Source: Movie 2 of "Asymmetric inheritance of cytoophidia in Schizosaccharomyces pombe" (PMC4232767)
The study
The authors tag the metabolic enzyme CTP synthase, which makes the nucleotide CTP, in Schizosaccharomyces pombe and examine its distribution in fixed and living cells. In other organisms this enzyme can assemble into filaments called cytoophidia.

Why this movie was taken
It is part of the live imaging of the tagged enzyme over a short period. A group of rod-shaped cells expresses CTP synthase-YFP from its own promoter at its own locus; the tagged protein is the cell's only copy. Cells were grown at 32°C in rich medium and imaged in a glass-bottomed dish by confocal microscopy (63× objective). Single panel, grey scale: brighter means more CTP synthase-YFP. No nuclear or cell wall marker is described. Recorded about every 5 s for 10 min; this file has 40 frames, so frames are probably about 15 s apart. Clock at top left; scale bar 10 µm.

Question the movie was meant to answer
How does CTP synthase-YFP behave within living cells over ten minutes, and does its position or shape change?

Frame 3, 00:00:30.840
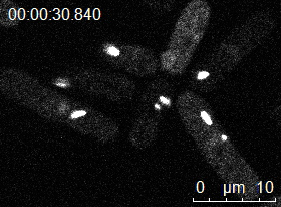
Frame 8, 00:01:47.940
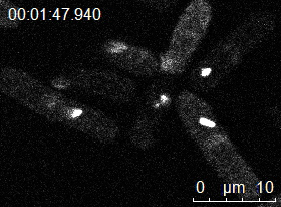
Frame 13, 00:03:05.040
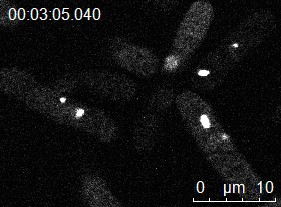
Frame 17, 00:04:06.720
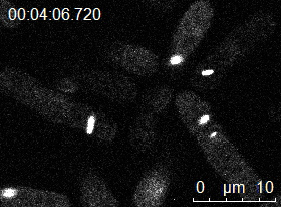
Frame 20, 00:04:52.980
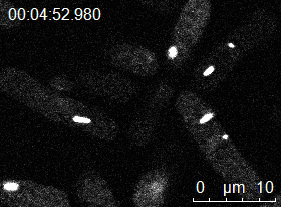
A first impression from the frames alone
A small CTP synthase dot travels almost all the way round a nucleus-sized rim. Seen: the dot's sharp positions in the lower right cell lie on one circle about 2.7 µm wide and, over the movie, cover most of its circumference. The upper right dot keeps to a circle of about 2.4 µm. When the dot loses focus, the haze lies inside the circle (frames 16 and 19), as expected for a body rolling over or under a sphere. Known: nuclei of this species are about this size, and the nucleolus fills a large crescent on one side of the nucleus. Inference: the dot is bound to, or confined against, the nuclear envelope. A dot inside the nucleus would have to slip between nucleolus and envelope, or the nucleolus would have to lie out of the section. A dot on the cytoplasmic face, or one anchored to a rotating nucleus, would meet no such obstacle. Nuclear cytoophidia are already reported in this species, so the new part is rim-restricted travel and which face it uses.

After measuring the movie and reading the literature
Nuclear enzyme filament skims the nuclear rim
In fission yeast, a small clump of the enzyme CTP synthase wanders round most of the edge of the nucleus within ten minutes; the source paper already plots this for this very cell, and what the movie adds is evidence that the clump is not simply carried by a turning nucleus.

Most fission yeast cells carry two CTP synthase filaments, a large one in the cytoplasm and a small one linked to the nucleus. The first reader noticed the small one circling a nucleus-sized rim and asked whether it is held at the envelope, and on which face.

First, the limits. No movie has an envelope or nucleolar marker or a z-stack, so the face cannot be proved here. My test of it (is the dot inside the edge of the nuclear signal?) gave 10 of 11 and 10 of 11 positions inside in two cells, but only 3 of 8 in the focal cell.

The observation itself is right. A thin ring appears in 3 of 3 cells measured. In the lower right cell, 29 sharp positions fit a 2.69 µm circle with 0.07 µm scatter and cover 14 of 18 sectors; points filling a disc do not do this. The upper right cell gives 2.44 µm over about half the rim. Movie 1, a separate recording, gives 2.43 µm with more scatter. Drift and repeated frames are not the cause.

Averaging the dim signal away from the dot shows that the ring encloses a bright half and a dark half. I infer chromatin side and nucleolus. Much of the reader's 'haze' is this bright half, though frames 16 and 19 hold a real defocused dot. The bright half is also a landmark. It turned by at most about 37° in 3 of 3 cells while the dot moved 199° or more, so the dot is not simply carried by a turning nucleus. Only the lower right cell has a track without ambiguous jumps.

In that cell alone the dot runs along the outer edge of the dark half. Movie 1's dot almost never entered its darkest sector (1 of 31 positions), so this is not general, and with the failed face test a position outside the envelope is not excluded for it.

The source paper already has the main result. Its text says nuclear filaments mostly stay at the nuclear periphery and may be tethered there. Fig. 5D,E is the projection and tracing of this very field, with this cell's ring. Fig. 2, with an envelope marker, shows the small filament at the inner side in one cell. A later tracking paper left nuclear filaments out, and my openly licensed searches found no later study of their rim motion.

What is left beyond the paper is small: numbers for the ring, evidence in three cells against whole-nucleus rotation, and one cell with passage along the dark half. Tethering, its mechanism and the nucleolar identity are untested; nucleolar and envelope markers with fast z-stacks would settle them.

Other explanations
1. Dot fixed to a rotating nucleus (about 3%). FOR: would draw a perfect ring. AGAINST, 3 of 3 cells: bright-half direction changed by only 37° (lower right, 126° to 163°), about 21° (upper right) and about 12° (Movie 1) over four time windows, while the unwrapped dot excursion was 318°, 199° and 409° (the last two include gaps of 3 and 9 frames with jumps of 124° and 171°, so their winding is uncertain). In the lower right cell the largest step is 84° in one frame, and the late travel is opposite to the small shift of the bright half. Dot haze may itself bias the bright direction, and the landmark's identity is inferred.
2. Dot on the cytoplasmic face (about 12%). FOR: runs along the dark side; in the lower right cell 5 of 8 usable centres lie at or outside the edge. AGAINST: Fig. 2; 20 of 22 inside in the other two cells.
3. Free diffusion in the nucleoplasm, ring made by focus selection (about 3%). AGAINST: no sharp dot in the interior in 29 of 29 lower right positions. Exclusion by chromatin without a tether is NOT separated from tethering.
4. Drift, splice or display artefact (under 1%). AGAINST: checks.

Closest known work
PMC4232767 (source, opened): same cell, same ring, same inference, and an envelope marker. Left over: ring numbers, the rotation test, passage along the dark half.
PMC6292696 (opened at nucleus passages): actin-based transport of cytoplasmic cytoophidia in this species; deliberately excludes the nuclear ones.
PMC6779450 (opened at passages): restates a shorter nuclear filament; no rim motion there.
PMC6868507, PMC10779087, PMC11432714 (opened for keywords only): no matches for the terms searched.
PMC5933923 (opened, abstract passage returned): inner-envelope protein Bqt4 is relatively mobile around the envelope; a different object.
PMC8967992 (opened at passages): nuclear pores are sparser over the nucleolus; a different object.

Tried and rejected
Inner face from the movie alone: withdrawn for the lower right cell (3 of 8 inside, mean -0.03 µm), though 20 of 22 in the other two; within the resolution limit, and the circle centre is fitted to the dots.
Rigid nuclear rotation: rejected in 3 of 3 cells.
Faster steps on the dark side: 31° vs 22° (lower right), 43° vs 35° with only 2 dark steps (upper right), 22° vs 18° (Movie 1); too small to claim.
Consistent avoidance of the dark half: positions in bright half 38%, 81% and 55%; not consistent.
Frame registration of the upper right cell failed (shift SD 2.5 px); in the lower right it widened the ring scatter from 0.073 to 0.092 µm and moved the diameter to 2.60 µm. Raw coordinates are used.
Haze as a guide to the face: confounded by the bright nuclear half.

